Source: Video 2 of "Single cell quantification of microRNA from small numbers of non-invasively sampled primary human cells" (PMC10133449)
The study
The authors develop a microfluidic chip in which individual human cells are moved by optical tweezer into separate small chambers, and the microRNA of each cell is to be captured on a printed spot and counted by fluorescence microscopy, without amplification.

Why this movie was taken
It illustrates the laser step of the method. One BEAS-2B cell (human bronchial epithelial line) sits in the cubicle of an analysis chamber and is targeted with a single pulse from an Nd:YAG laser (1064 nm; 6 ns according to the methods). Single brightfield view, no fluorescent marker, so grey levels report only optical contrast. The methods give a 60x oil objective for all experiments. The thick dark line with bright edges appears to be the chamber wall, and its recess the cubicle. A red box surrounds the cell in the first frame; its meaning is not explained. No clock or scale bar is visible; the frame interval, time of the pulse and playback speed are not stated.

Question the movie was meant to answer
What happens to the isolated cell and its surroundings when the laser pulse is delivered?

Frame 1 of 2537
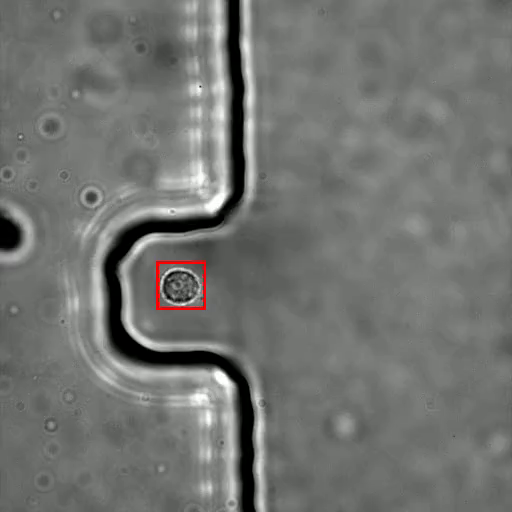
The system is a single BEAS-2B bronchial epithelial cell, held alone in a recess of its chamber so that whatever it releases can be assigned to it. In a living cell the plasma membrane keeps microRNAs inside, mostly in the cytoplasm and bound to Argonaute proteins, where they guide repression of messenger RNAs. To be counted, these molecules must get out, diffuse through the chamber fluid and reach the capture spot, so the membrane is the barrier the laser step has to break. From other work, a focused nanosecond pulse at 1064 nm can ionise water into a brief plasma, and the resulting shock wave and expanding, collapsing cavitation bubble tear cells by mechanical force faster than they can reseal. The movie tests whether one pulse does this here, and how far the disturbance reaches.

For now the cell looks intact. It is nearly round, as an epithelial cell becomes when it lacks spread adhesions and its actin cortex pulls it taut. Its continuous sharp edge and dense, granular interior, probably organelles and perhaps a nucleolus, suggest that the membrane still retains its contents. Brightfield alone cannot prove viability. No bubble or spilled debris surrounds it, so this is probably the state before the pulse.

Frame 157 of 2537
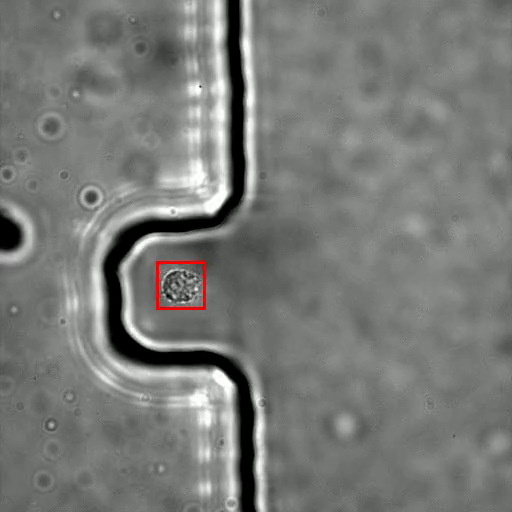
The cell is probably still whole and is being brought into a different focus, so its membrane should still hold most of its microRNA. Its smooth bright rim is unchanged until about frame 146, then breaks up step by step, and by frame 157 the rim is ragged and the interior looks coarsely granular. The outline keeps its diameter and position, and no flash, gas bubble or spilled debris appears, so nothing yet reports a pulse.

Lysis would also weaken the edge, because escaping cytosolic protein brings the cell's refractive index closer to that of the medium. But a burst cell should shrink, swell or shed material, and here only the pattern changes. The fine fringes along the nearby wall and the specks outside the chamber shift slightly over the same frames, which fits a small focus change: the bright halo of a transparent cell fades near true focus, and organelles at another depth come into view. The field is unlabelled, so a small leak cannot be excluded, and Argonaute–microRNA complexes are invisible either way.

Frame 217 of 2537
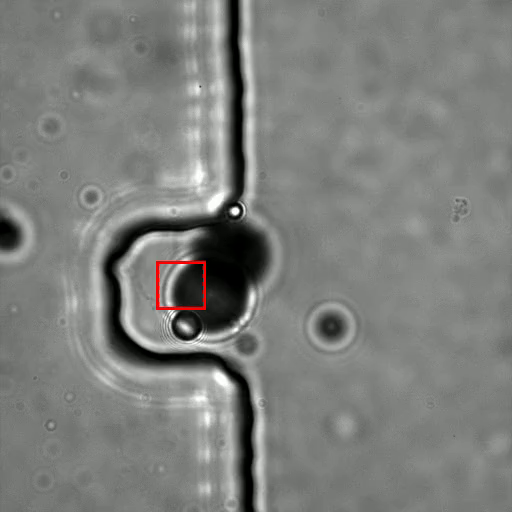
The laser pulse has now destroyed the BEAS-2B cell. Its granular body stays unchanged until frame 207; at about frame 211 light saturates nearly all of the field around it, probably plasma emission plus scattered laser light; and by frame 217 no recognisable cell remains. Gas bubbles, the largest about twice the cell's width, now fill much of the cubicle and its mouth.

Plasma formation and violent cavitation probably tore the membrane and cytoskeleton together, since simple permeabilisation would have left a remnant. That the cell was still in place just before the flash means its coarser look from about frame 157 was not lysis. The visible bubbles are probably residual gas, as a primary cavitation bubble usually collapses within microseconds. A granular clump newly seen far out in the chamber, between seven and eight cell widths from where the cell lay, may be cell debris, suggesting that jets and flow reach well beyond the cubicle. Such flow would scatter Argonaute–microRNA complexes faster than diffusion, though their release is not visible. The wall still looks continuous, its thinner outline probably optical.

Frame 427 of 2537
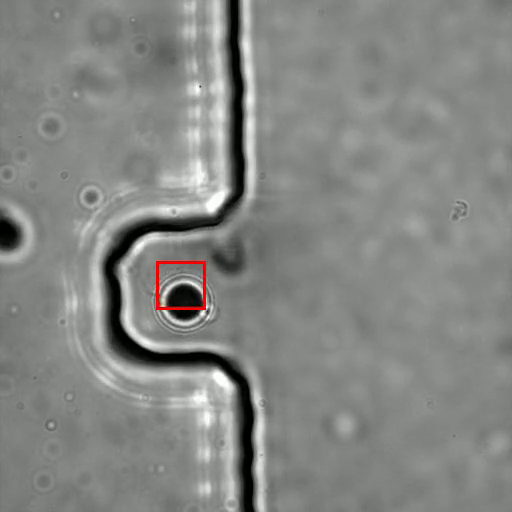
The gas left by the pulse is dissolving back into the medium, and no cell reappears as it clears, which supports complete disruption rather than a cell hidden behind bubbles. The smaller bubbles vanish first, those at the cubicle corner and out in the chamber by frame 287, while the largest shrinks steadily to about half its width. This order fits surface tension, which raises the pressure in small bubbles most and drives their gas into solution; a vapour cavity would have collapsed far sooner. The second large bubble, at the mouth, fades to a faint smear that could be its last gas or cell residue.

Fine granular material by the remaining bubble's rim may be membrane or protein debris gathered at the gas–liquid surface. The distant clump barely moves, so strong flow has probably ceased, leaving released Argonaute–microRNA complexes to spread mainly by diffusion, still unseen. The wall, now uncovered, keeps its outline, so lasting damage is confined to the cell.

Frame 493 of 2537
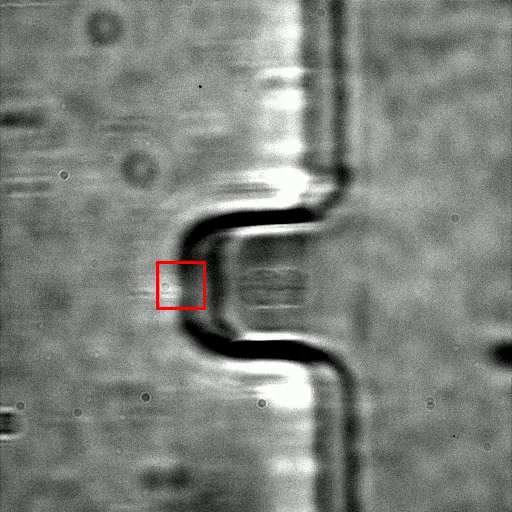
The first cell's response leaves the record here: the stage carries the view more than thirty cell widths away, across what is probably the far wall of the first chamber, to another cubicle. Nothing in this interval reports further lysis. The first cell's last gas bubble was still undissolved when it left view, and any remaining debris and Argonaute–microRNA complexes are no longer followed.

The new recess holds a granular body with bright borders, about as tall as the first cell. It is probably a second isolated BEAS-2B cell awaiting its own pulse. Because a wall seems to separate the two sites, material released by the first cell should not mix with what this one will release. Its stretched shape is motion blur, so whether its membrane is intact cannot yet be judged. No gas bubble is evident around it. The large dark disc passed on the way could be trapped air or a chip feature, and cannot be tied to the pulse.

The box stays fixed as the chip moves, so it probably marks the laser target rather than a particular cell.

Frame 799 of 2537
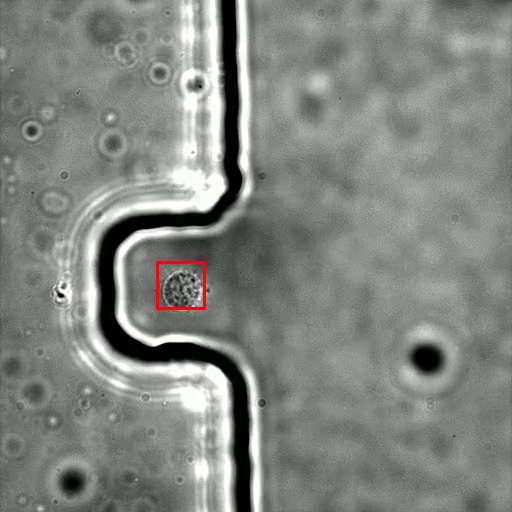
The second cell is being centred for its own pulse and has probably not been hit. Sharp focus confirms the frame 493 guess: this is another isolated, nearly round cell with a bright rim and granular cytoplasm. Its membrane therefore probably remained intact through the first pulse, fired more than thirty cell widths away and probably behind a wall, which argues that lethal shock and cavitation effects did not reach this cubicle, although brightfield cannot exclude small leaks. Cell and wall shift together into the box by frame 646, so the stage, not cell migration, moves it.

Between about frames 711 and 748 the rim fades and the granules look coarser, while diameter and position hold and no gas or debris appears. The first cell looked like this just before it was destroyed, so the repeat strengthens the view that a small focus change, not lysis, causes it. Most microRNA probably remains inside. The dark disc in the chamber does not shrink, unlike the gas left by the first pulse, so it is probably unrelated to it.

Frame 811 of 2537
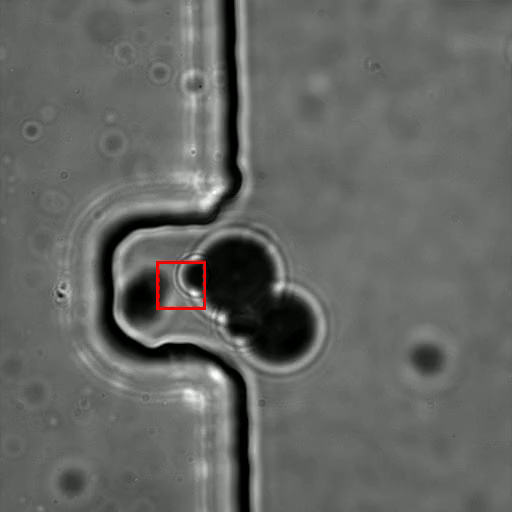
The pulse has now reached the second BEAS-2B cell and destroyed it. The cell is still whole at frame 799. At frame 805 light centred on it saturates the camera, as it did for the first cell, probably plasma emission plus scattered laser light, so the glare overstates the plasma's true size. By frame 809 no cell remnant is recognisable, which confirms that the coarse granularity beforehand was not lysis. Repeating the first cell's outcome, this points to explosive disruption of membrane, cytoskeleton and organelles rather than gradual leakage.

Gas bubbles, the largest about two and a half times the cell's width, now sit mostly at the cubicle mouth, with a blurred dark body deeper inside, probably another bubble at a different height. The walls probably directed expansion and flow outward. A small granular speck new in the chamber, several cell widths away, may be debris. The bubbles barely change by frame 811, so they are residual gas, not the primary cavity. The wall remains continuous. Argonaute–microRNA complexes have probably been expelled, but remain unseen.

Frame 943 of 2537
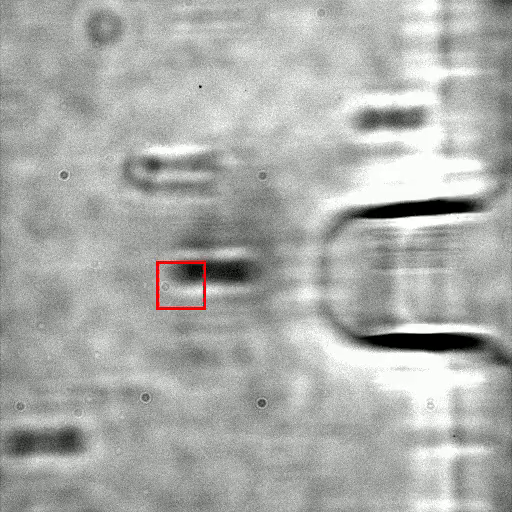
Gas from the second pulse is redissolving, and no trace of the BEAS-2B cell emerges as the cubicle clears, so the complete disruption seen with the first cell is repeated. The small bubble where the cell had been is gone by frame 855. The dark body deeper inside shrinks, rounds up and vanishes by frame 877, which supports my guess that it was gas. The two large bubbles at the mouth persist, only slightly smaller, as expected if surface tension drives gas out of small bubbles fastest. The chamber speck stays put, so strong flow has probably ceased and released Argonaute–microRNA complexes, unseen here, would now spread mainly by diffusion. The wall remains continuous.

The stage then leaves this site with its gas undissolved, and another recess arrives. Faint streaks inside could be a third cell, but motion blur hides any membrane. A large dark disc again appears during transit, which favours a chip feature over pulse-made gas.

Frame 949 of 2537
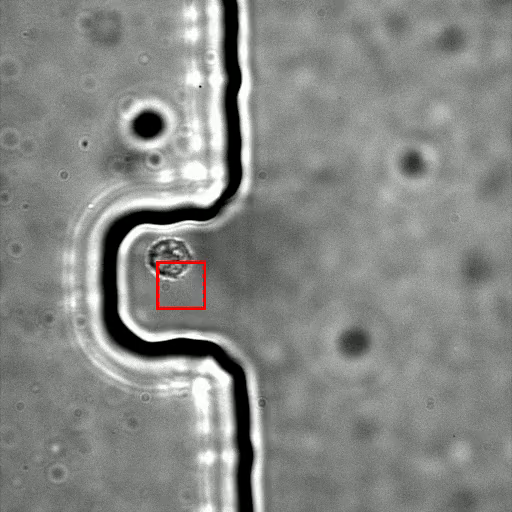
A third BEAS-2B cell now lies in its cubicle, apparently intact and not yet hit, which confirms my guess that the streaks at frame 943 were a cell. Once the stage stops, the cell shows a nearly round outline, a thin bright rim and a densely granular cytoplasm, with no gas or debris beside it. Its membrane therefore probably still holds in its Argonaute–microRNA complexes. The two earlier pulses, the nearer one more than thirty cell widths away and probably behind a wall, seem not to have lysed this cell, although small leaks would be invisible.

The cell sits close to one side wall and only partly inside the box, so it probably still has to be centred. Its rounded shape suggests little spreading on the surface. It travelled with the chip, probably because viscous drag keeps the cell and the confined fluid moving together, or through weak adhesion.

The sharp dark disc lies behind the wall, outside the chamber, further supporting a chip feature rather than pulse-made gas.

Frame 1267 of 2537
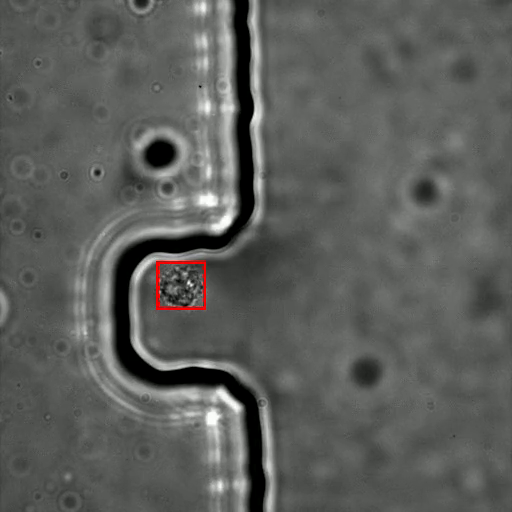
The third BEAS-2B cell has been brought to its target and is probably still intact, so most of its Argonaute–microRNA complexes should still be inside. From frame 1055 to frame 1161, cell and wall shift together by the same distance until the cell fills the box. The stage therefore carries it, with no sign of active migration, and its unchanged position beside the wall suggests weak adhesion or fluid that is nearly still.

The cell then holds its round outline, bright rim and granular cytoplasm until about frame 1206. From there to frame 1267 the rim fades step by step and the granules look coarser, but the cell's diameter does not clearly change and no gas or debris appears. The field dims over much of the same period, and the fringes along the wall alter too. A small focus change together with a changed display range explains this better than lysis, which would not touch the wall. This is the third such repeat, and the first two cells were destroyed soon afterwards, so the third pulse is probably close.

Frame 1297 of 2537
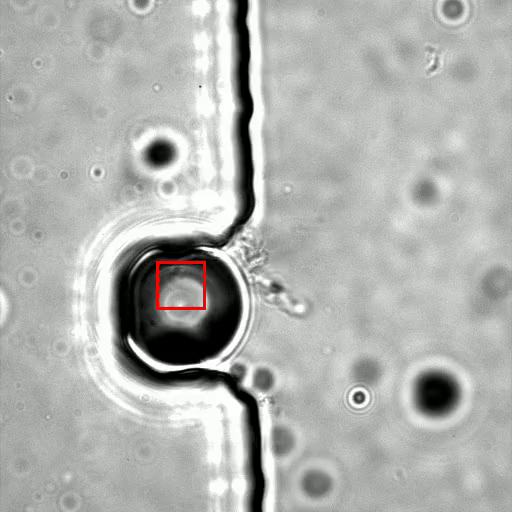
The third pulse has now destroyed its BEAS-2B cell, as expected, and this time some of the wreckage can be seen. The cell is still in place at frame 1292, its granules unchanged since frame 1267, so nothing leaked slowly beforehand. By frame 1297 one gas bubble, about three cell widths across, fills the cubicle.

Stringy granular material now lies just outside the mouth, with another clump about seven cell widths away. These are probably membrane, cytoskeleton and perhaps chromatin, thrown out through the only open side as the cavity expanded and collapsed. The cell is therefore shredded but not wholly dispersed, which qualifies my earlier "no trace" wording. Some Argonaute–microRNA complexes may stay trapped in such debris or on the bubble surface, though this is not visible.

Smaller dark bodies new in the chamber are probably bubbles at various heights. The disc behind the wall is unchanged, consistent with a chip feature, and the wall remains continuous.

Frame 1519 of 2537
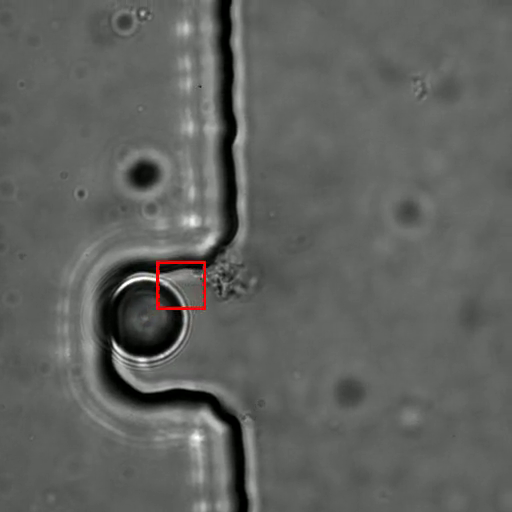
The third cell's wreckage recoils into a compact clump rather than dispersing, while the gas left by the pulse redissolves. The strand that trailed from the cubicle mouth at frame 1297 is already shorter and kinked by frame 1306 and curled up by frame 1334. Its reach from the wall corner falls from about two cell widths to little more than one, fast at first and then hardly at all. The debris stays at the corner as the large bubble shrinks to about two thirds of its width, so it is held by the wall, not the gas surface. Such decelerating retraction suggests an elastic network, probably chromatin or cytoskeleton. A tiny bubble caught on the strand disappears by frame 1316, however, and its collapse or fluid drawn in by the large bubble could also pull. Argonaute–microRNA complexes might be caught in it, but soluble ones should diffuse past.

The bubble's retreat uncovers clear fluid with no cell remnant behind it. Small bodies at the mouth vanish by frame 1334 and the large one in the chamber by frame 1371, confirming gas. Two blurred spots persist, so not every dark body was a bubble. The distant clump stays put until the stage moves everything together, so pulse-driven flow has probably ceased.

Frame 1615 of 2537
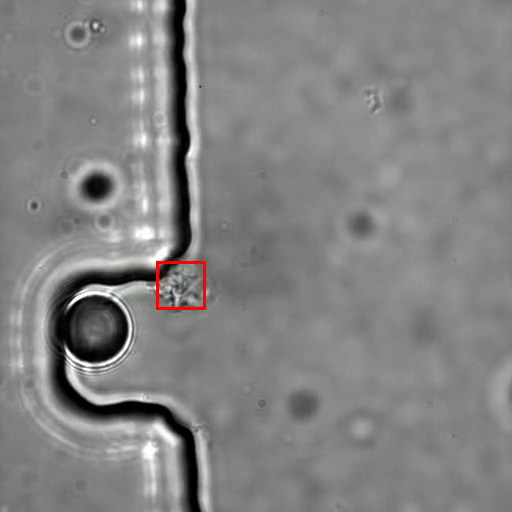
The third cell's debris has settled into a stable, wall-bound remnant, and it is being brought to the laser target, probably for a second pulse. From frame 1519 to about frame 1583 the clump, wall and distant debris all shift together, so the stage carries the remnant into the box. It then stays there. This supports the box as the laser target and suggests that one pulse left more material than the operator wanted.

The clump keeps its size and position at the wall corner, so the recoil has ended and the fragments cohere and adhere. Entangled chromatin, cytoskeleton and membrane would behave this way, although brightfield cannot identify them. Any Argonaute–microRNA complexes trapped inside could reach the capture spot late or not at all, which would make a second pulse useful. The coarser granules inside the box probably reflect local contrast.

The gas bubble loses only about a tenth of its width, consistent with slow dissolution. The two blurred spots keep pace with the chip, so they are probably settled or attached.

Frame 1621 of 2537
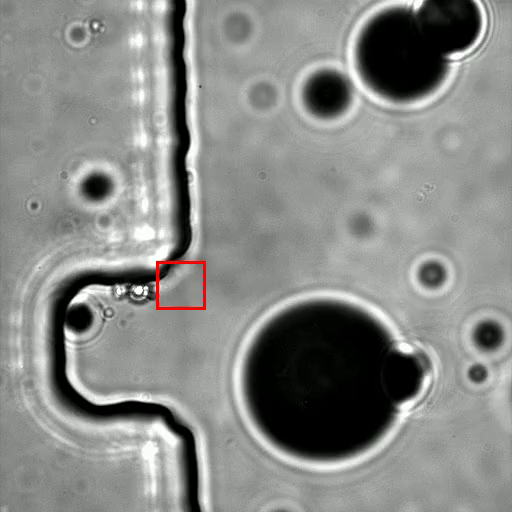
The laser has almost certainly hit the third cell's remnant with a second pulse, breaking up the wall-bound clump. It fills the box at frame 1615 but is gone by frame 1619, when new gas bubbles occupy the chamber. The flash itself is not seen.

Adhesion and entanglement that survived the first pulse have therefore failed. Bright beads now line the cubicle wall just inside the mouth; they could be compacted debris, tiny bubbles or both. A faint curved granular trace is new inside the cubicle, where the older bubble lay a moment before, and is probably debris thrown inward or left by that bubble's surface. The distant clump is missing from its old place, and a smaller granular speck lies several cell widths away, probably a fragment moved by flow. The largest bubble, nearly four cell widths across, sits outside the cubicle, as expected for a pulse fired at its open mouth.

The older bubble abruptly shrinks to less than half its width, too fast for dissolution, so it was probably split or partly swept out. Trapped Argonaute–microRNA complexes may have been freed, but this is unseen. The wall remains continuous.

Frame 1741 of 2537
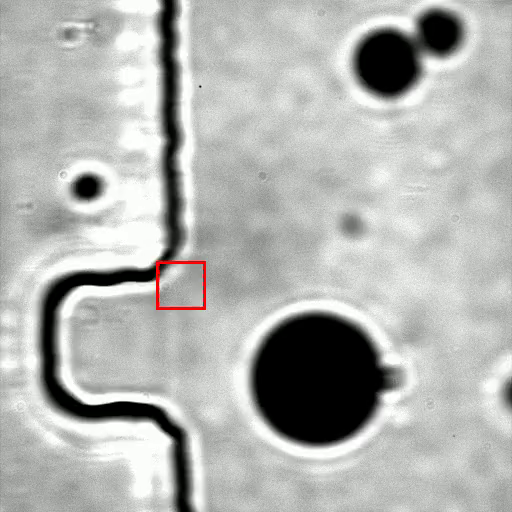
The second pulse seems to have removed most of the third cell's visible remnant from the cubicle, and its gas is now redissolving. The bright beads along the cubicle wall shrink one by one and are gone by frame 1681, so they were mainly tiny bubbles, not the compacted debris I had allowed for. The older bubble in the corner also vanishes by then. The faint granular arc beside it stays fixed while that bubble shrinks away, so it is solid material stuck to the chip, not part of the bubble's edge. It was there as soon as the pulse had passed, so this slow dissolution did not deposit it; it is probably cell debris thrown there.

No clump re-forms at the wall corner, unlike after the first pulse, so the elastic network was probably broken up or expelled. The granular speck in the chamber stays put, so strong flow has probably ceased and any freed Argonaute–microRNA complexes, unseen, would spread by diffusion.

The large bubble outside the mouth loses only about a sixth of its width, while most small ones disappear. At frame 1741 wall and bubbles shift together as the stage begins to move; the sharper contrast reflects illumination or display.

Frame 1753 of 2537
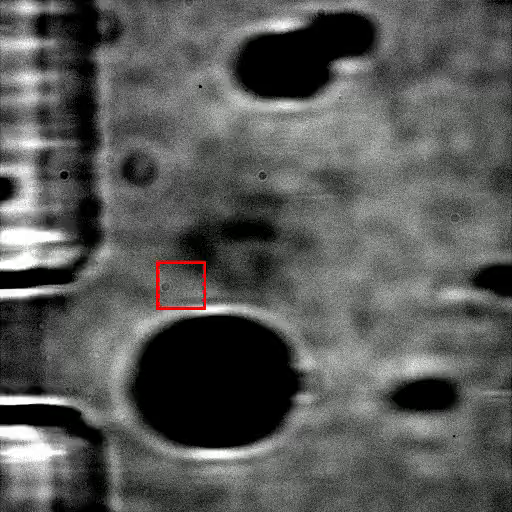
The third cell's site shows no new lysis or release here; the stage is carrying the chip away while gas from the second pulse is still undissolved. The wall, the bubbles and the blurred spot in the chamber all shift together by about the same distance, so the fluid and whatever it holds travel with the chip rather than being stirred. The bubbles look widened only along the direction of travel, and the largest keeps its height, so this is motion blur, not gas growth. The two touching bubbles in the chamber likewise appear joined, but blur explains that better than coalescence.

No intact cell or re-formed clump is recognisable in the part still in view, although fine debris would be smeared out. Any Argonaute–microRNA complexes freed here would continue diffusing toward the capture spot, unseen. The field does not change further by frame 1753, so that image may be held.

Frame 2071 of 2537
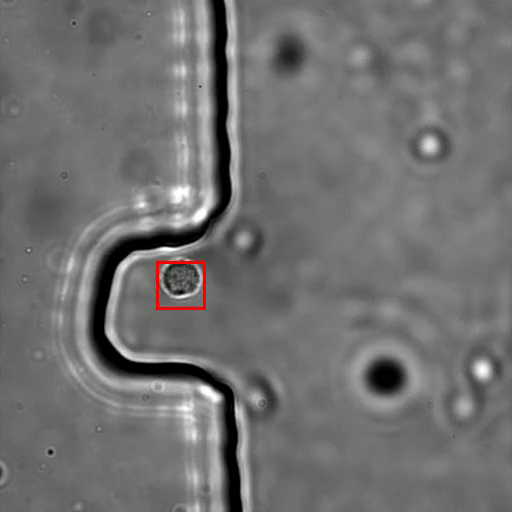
A fourth BEAS-2B cell now occupies another cubicle, reached after the stage crossed more than twenty-five cell widths and probably the previous chamber's far wall. It appears intact and is being brought to the laser target, so its Argonaute–microRNA complexes should still be mostly inside. The cell keeps its diameter, round outline and continuous bright rim throughout, without the swelling or blebs expected of osmotic or apoptotic failure. If it was already in place during the four earlier pulses, their lethal effects apparently did not reach it, although small leaks would be invisible.

The cell barely shifts until frame 1859, then moves into the box by about frame 2018. The wall and the chamber bodies move equally, so the stage carries it. Its constant gap from the side wall suggests weak adhesion or nearly still fluid, as with the third cell. Its granules look somewhat darker inside the box, but the rim persists, so this fits altered contrast better than lysis.

The dark disc in this chamber does not shrink, unlike pulse-made gas, so it is probably a particle or chip feature. Two blurred bodies with dark crescents also lie by the two corners of the mouth and move with the chip, so they are probably attached features already present before any pulse here.

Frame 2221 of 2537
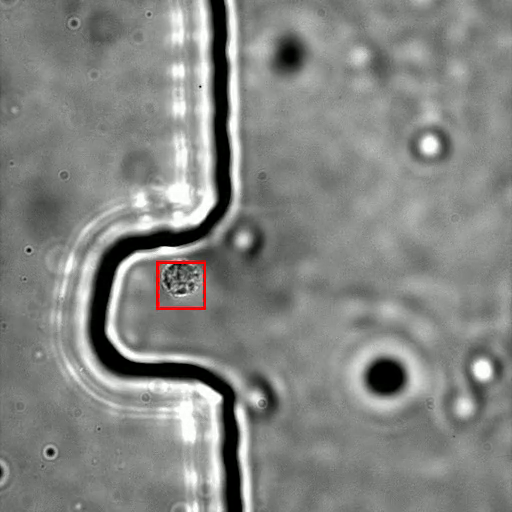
The fourth BEAS-2B cell is probably still whole and is being readied for its pulse, so its membrane should still hold most of its Argonaute–microRNA complexes. Its rim thins gradually to frame 2146 and is nearly lost by frame 2171, while coarse granules and small round bodies, perhaps vesicles or other organelles, stand out. Its diameter and position hold, with no blebs, debris or gas.

The same change preceded destruction of the other three cells. Here, small specks outside the chamber gain rings, the wall's edges brighten, and the part of the cell lying outside the box loses its rim as well, so a focus change probably contributes along with raised contrast. A transparent cell's bright rim weakens near true focus. If the laser shares the objective, focusing on the cell's interior would also place the plasma there, though this is a guess.

From frame 2171 the cell shows no further clear change, so no slow lysis is evident.

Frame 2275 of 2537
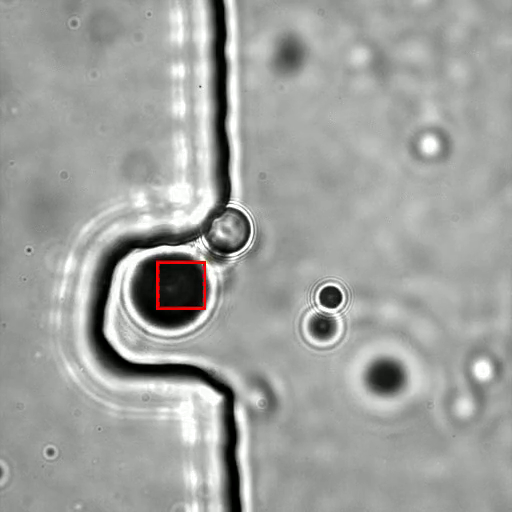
The fourth BEAS-2B cell has now been destroyed, almost certainly by its own pulse. It is whole at frame 2221, but by frame 2230 a gas bubble more than twice its width fills much of the cubicle and no remnant is recognisable. The flash is not seen. The abruptness again favours explosive disruption by plasma and cavitation over slow leakage, though the bubble could still hide fragments.

The gas then redissolves. A tiny bubble at the mouth's far corner is gone by frame 2257, the one at the near corner loses about a quarter of its width, and the largest loses less, as surface tension predicts. Bright, stringy material between these two bubbles may be cell debris caught there, or refracted light.

Two bubbles now lie several cell widths out in the chamber, so the disturbance reached there, yet blurred bodies nearby keep their places, probably because they are attached. The wall remains continuous. Argonaute–microRNA complexes have probably escaped, unseen.

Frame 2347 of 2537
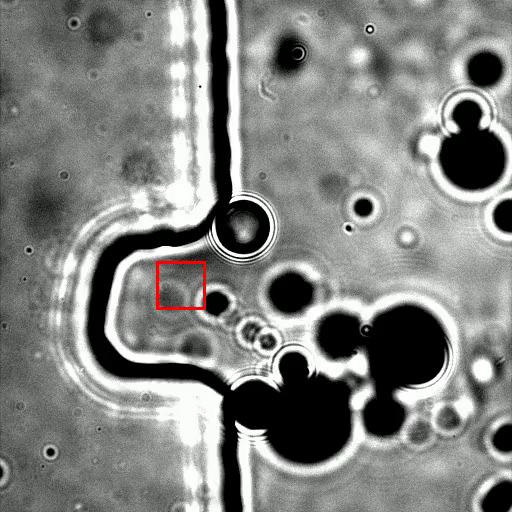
A second pulse strikes the fourth cell's site, dispersing gas and any hidden remnant out of the cubicle. Until frame 2335 the gas only redissolves: the cubicle bubble loses about a sixth of its width and the two small chamber bubbles disappear, one leaving a granular speck, probably protein or membrane gathered on its surface. The brightening of the whole field at frame 2287 changes no structure, so it is probably illumination, not a pulse. At about frame 2341, by contrast, a saturating flash centred on the box marks the pulse itself, like those that destroyed the first two cells.

By frame 2347 the cubicle bubble is gone and many bubbles crowd the mouth and chamber, some about eight cell widths away, far more than after the first pulse. The uncovered recess holds no recognisable cell, only faint blurred bodies, but this cannot show what the first pulse left. A curved fragment new in the chamber may be ejected debris. Two bright bodies there keep their places, so they are probably attached. The visible wall remains continuous. Trapped Argonaute–microRNA complexes may have been freed and mixed by flow, unseen.

